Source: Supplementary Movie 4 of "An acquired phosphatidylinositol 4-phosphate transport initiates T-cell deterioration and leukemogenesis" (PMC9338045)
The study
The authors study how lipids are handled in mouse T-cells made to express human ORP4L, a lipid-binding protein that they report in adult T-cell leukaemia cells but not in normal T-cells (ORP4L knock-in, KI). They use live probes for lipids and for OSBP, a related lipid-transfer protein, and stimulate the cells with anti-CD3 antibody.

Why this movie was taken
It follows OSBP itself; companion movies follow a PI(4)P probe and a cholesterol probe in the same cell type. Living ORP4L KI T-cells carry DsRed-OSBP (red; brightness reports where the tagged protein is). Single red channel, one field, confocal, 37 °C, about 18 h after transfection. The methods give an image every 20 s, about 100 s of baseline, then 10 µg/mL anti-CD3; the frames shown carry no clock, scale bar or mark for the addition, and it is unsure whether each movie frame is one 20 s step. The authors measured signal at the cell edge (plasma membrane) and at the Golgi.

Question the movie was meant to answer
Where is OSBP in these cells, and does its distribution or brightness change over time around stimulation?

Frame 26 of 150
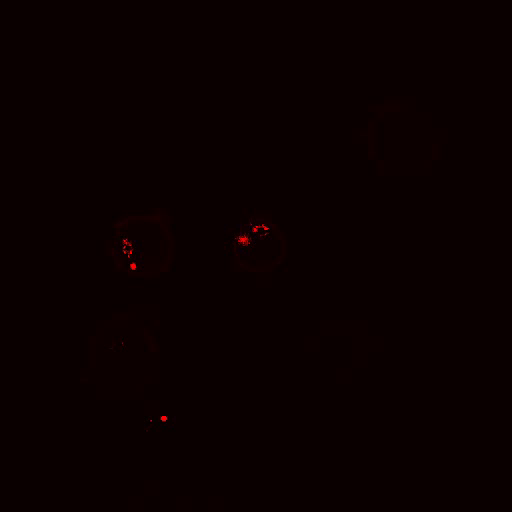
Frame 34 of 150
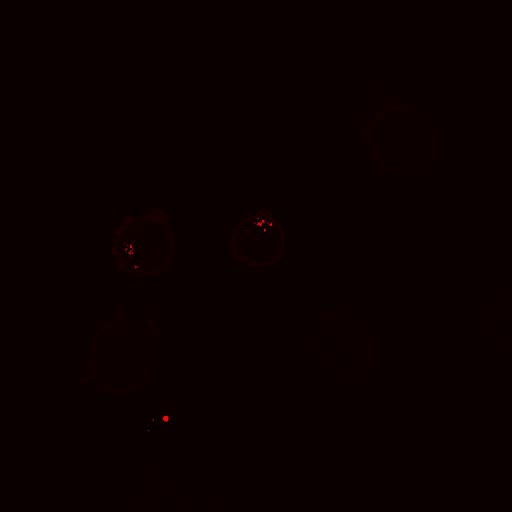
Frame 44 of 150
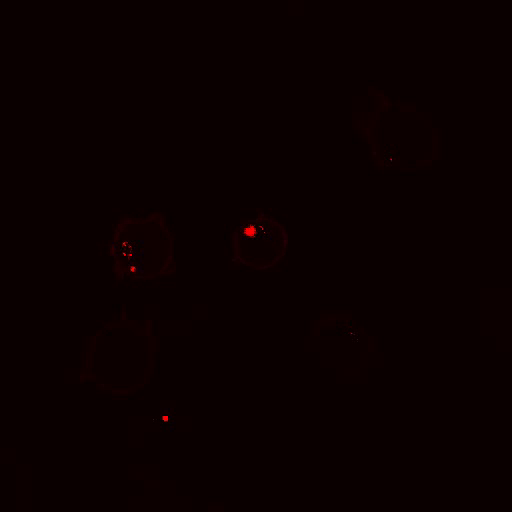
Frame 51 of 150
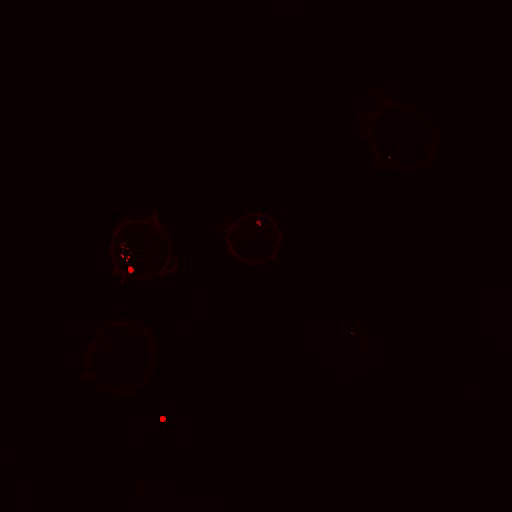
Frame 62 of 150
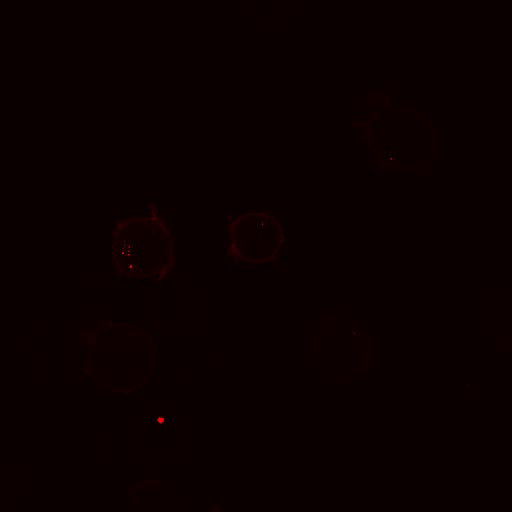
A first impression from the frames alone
Two OSBP-bearing compartments draw together and are later seen as one. Seen: at frames 11-30 the mass lies on the cell flank facing its neighbour, clearly apart from the arc. By eye, the gap between their centres shrinks by about a third to a half over frames 39-47, with the mass moving round the cell edge toward the arc. By frame 51 only one cluster remains, at about the arc's position. When the pool returns at frames 121-150 it is a single grainy mass under the upper edge, and no separate arc reappears. This corrects my notes and summary, which said the mass keeps returning to one place. The shortening gap is gradual, unlike the abrupt brightness swings, so the two may be separate behaviours. Inference: a Golgi fragment or pericentriolar endosome cluster may have moved to and joined the main Golgi, as could happen when a stimulated T-cell repositions its centrosome. Cell rolling, or loss of the arc with the mass drifting alone, could look the same.

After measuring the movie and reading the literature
Two OSBP spots approach, but merging is unproven
In one T-cell a grainy OSBP-bearing patch moved around the cell toward a Golgi-like arc and a single patch was later seen near the arc's old place, but the patch faded out while still separate, so the movie does not show the two joining.

The deciding tests, a z-stack and organelle markers, cannot be run on this single-plane, single-colour movie, so joining can be neither shown nor excluded.

In one ORP4L knock-in T-cell, DsRed-OSBP marks a beaded arc under the upper edge, presumably Golgi, and a grainy mass on the left flank. The first reader saw them draw together and later appear as one.

The approach is real in this one cell. From frame 26 to 48 the centre gap falls from 19.8 to about 12 pixels, roughly 0.8 to 0.5 cell radii, and the mass does most of the moving, about 30 degrees. But much of it comes before frame 39, and part reflects the arc losing its far lobes: to the nearest lobe the gap falls only from 15.7 to 12.5 pixels. Nor is it one-way. At frames 10-12 the outlines were a pixel apart, then separated again by frame 16.

Joining is not seen. The mass switched off four times in frames 1-60, and in four of four its outline was still 5-6 pixels from the arc. After frame 48 the arc alone remains, continuous in position.

Some results favour joining. The centre gap at the four switch-offs falls steadily, 21, 16, 15 and 12 pixels. The arc brightens briefly at frames 49-53. In the late frames, a spot where the old arc might lie occurs in only 3 of 30, so I cannot show that the arc survives beside the mass. Neither body is visible from about frame 71 to 120. At 121 a grainy cluster appears about 4 pixels from the mass's last position and drifts to the arc's old place.

The mass's brightness correlates with the arc and with the neighbouring cell's structures in frames 1-60, suggesting a shared focus or acquisition part; an extracellular dot does not follow. Rolling in depth is also open.

It does not repeat: the neighbour's ring and blob stay apart, as do two PI(4)P clusters in Movie 3, though with another probe.

The paper's Fig. 3b appears to show the other cell, and its text reports OSBP shuttling, not approaching compartments. The nearest known result is that stimulated T-cells move the centrosome with Golgi and endosomes; OSBP-linked waves on Golgi membranes are also known. What is left is one cell with two bodies coming closer, most simply an organelle shifting beside the Golgi and leaving the focal plane. Identity, mechanism and any link to anti-CD3 are untested.

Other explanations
True joining of a Golgi fragment or endosome cluster with the Golgi (about 18%): for, falling gap, single late cluster at the arc's angle, transient arc gain at f49-53, no arc recovered late; against, outlines apart at 4 of 4 switch-offs, the only contact (f10-12) re-opened, the gain is gone by f54-56, both bodies unseen about f71-120.
Out-of-plane rolling of the cell (about 17%): for, foreshortening plus fading; cell centre and rim shift by several px; against, a left-rim protrusion turned about 8 deg over f45-54 while the mass turned about 30 over f26-48 (different windows, protrusion not a fixed mark). Pure in-plane rotation is excluded because distance changes. Not excluded in 3D.
Display or compression artefact (about 5%): blocky 8-bit video with abrupt steps limits dim signal, but bright bodies drift smoothly.

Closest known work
Nearest, PMC6608937 (opened): within minutes of TCR stimulation the T-cell centrosome moves, carrying Golgi and endosomes. Same: stimulated T-cells, organelle repositioning. Differs: localized stimulus, centrosome marker, no OSBP, no two bodies approaching. PMC10664280 (opened): OSBP/PI(4)P waves at the TGN; same: OSBP-linked brightness swings; differs: RPE1 and MDCK cells, intensity not position. PMC3708132, PMC8873515 (abstracts only): centrosome polarisation. Searches 33 and 38 found no lymphocyte Golgi-fragment merging. What is left as new: one cell in which two OSBP-bearing bodies come closer, without shown joining.

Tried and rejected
A check failed (missing module); first crops cut the cell top and were redone. Rim fits before f26 and at f80-110 unreliable, discarded. Pure in-plane rotation rejected (distance changes). Global focus alone rejected (dot does not follow). My earlier claims that the arc persists under the late mass and that the arc gained no signal were withdrawn after a check and a recheck of a check.

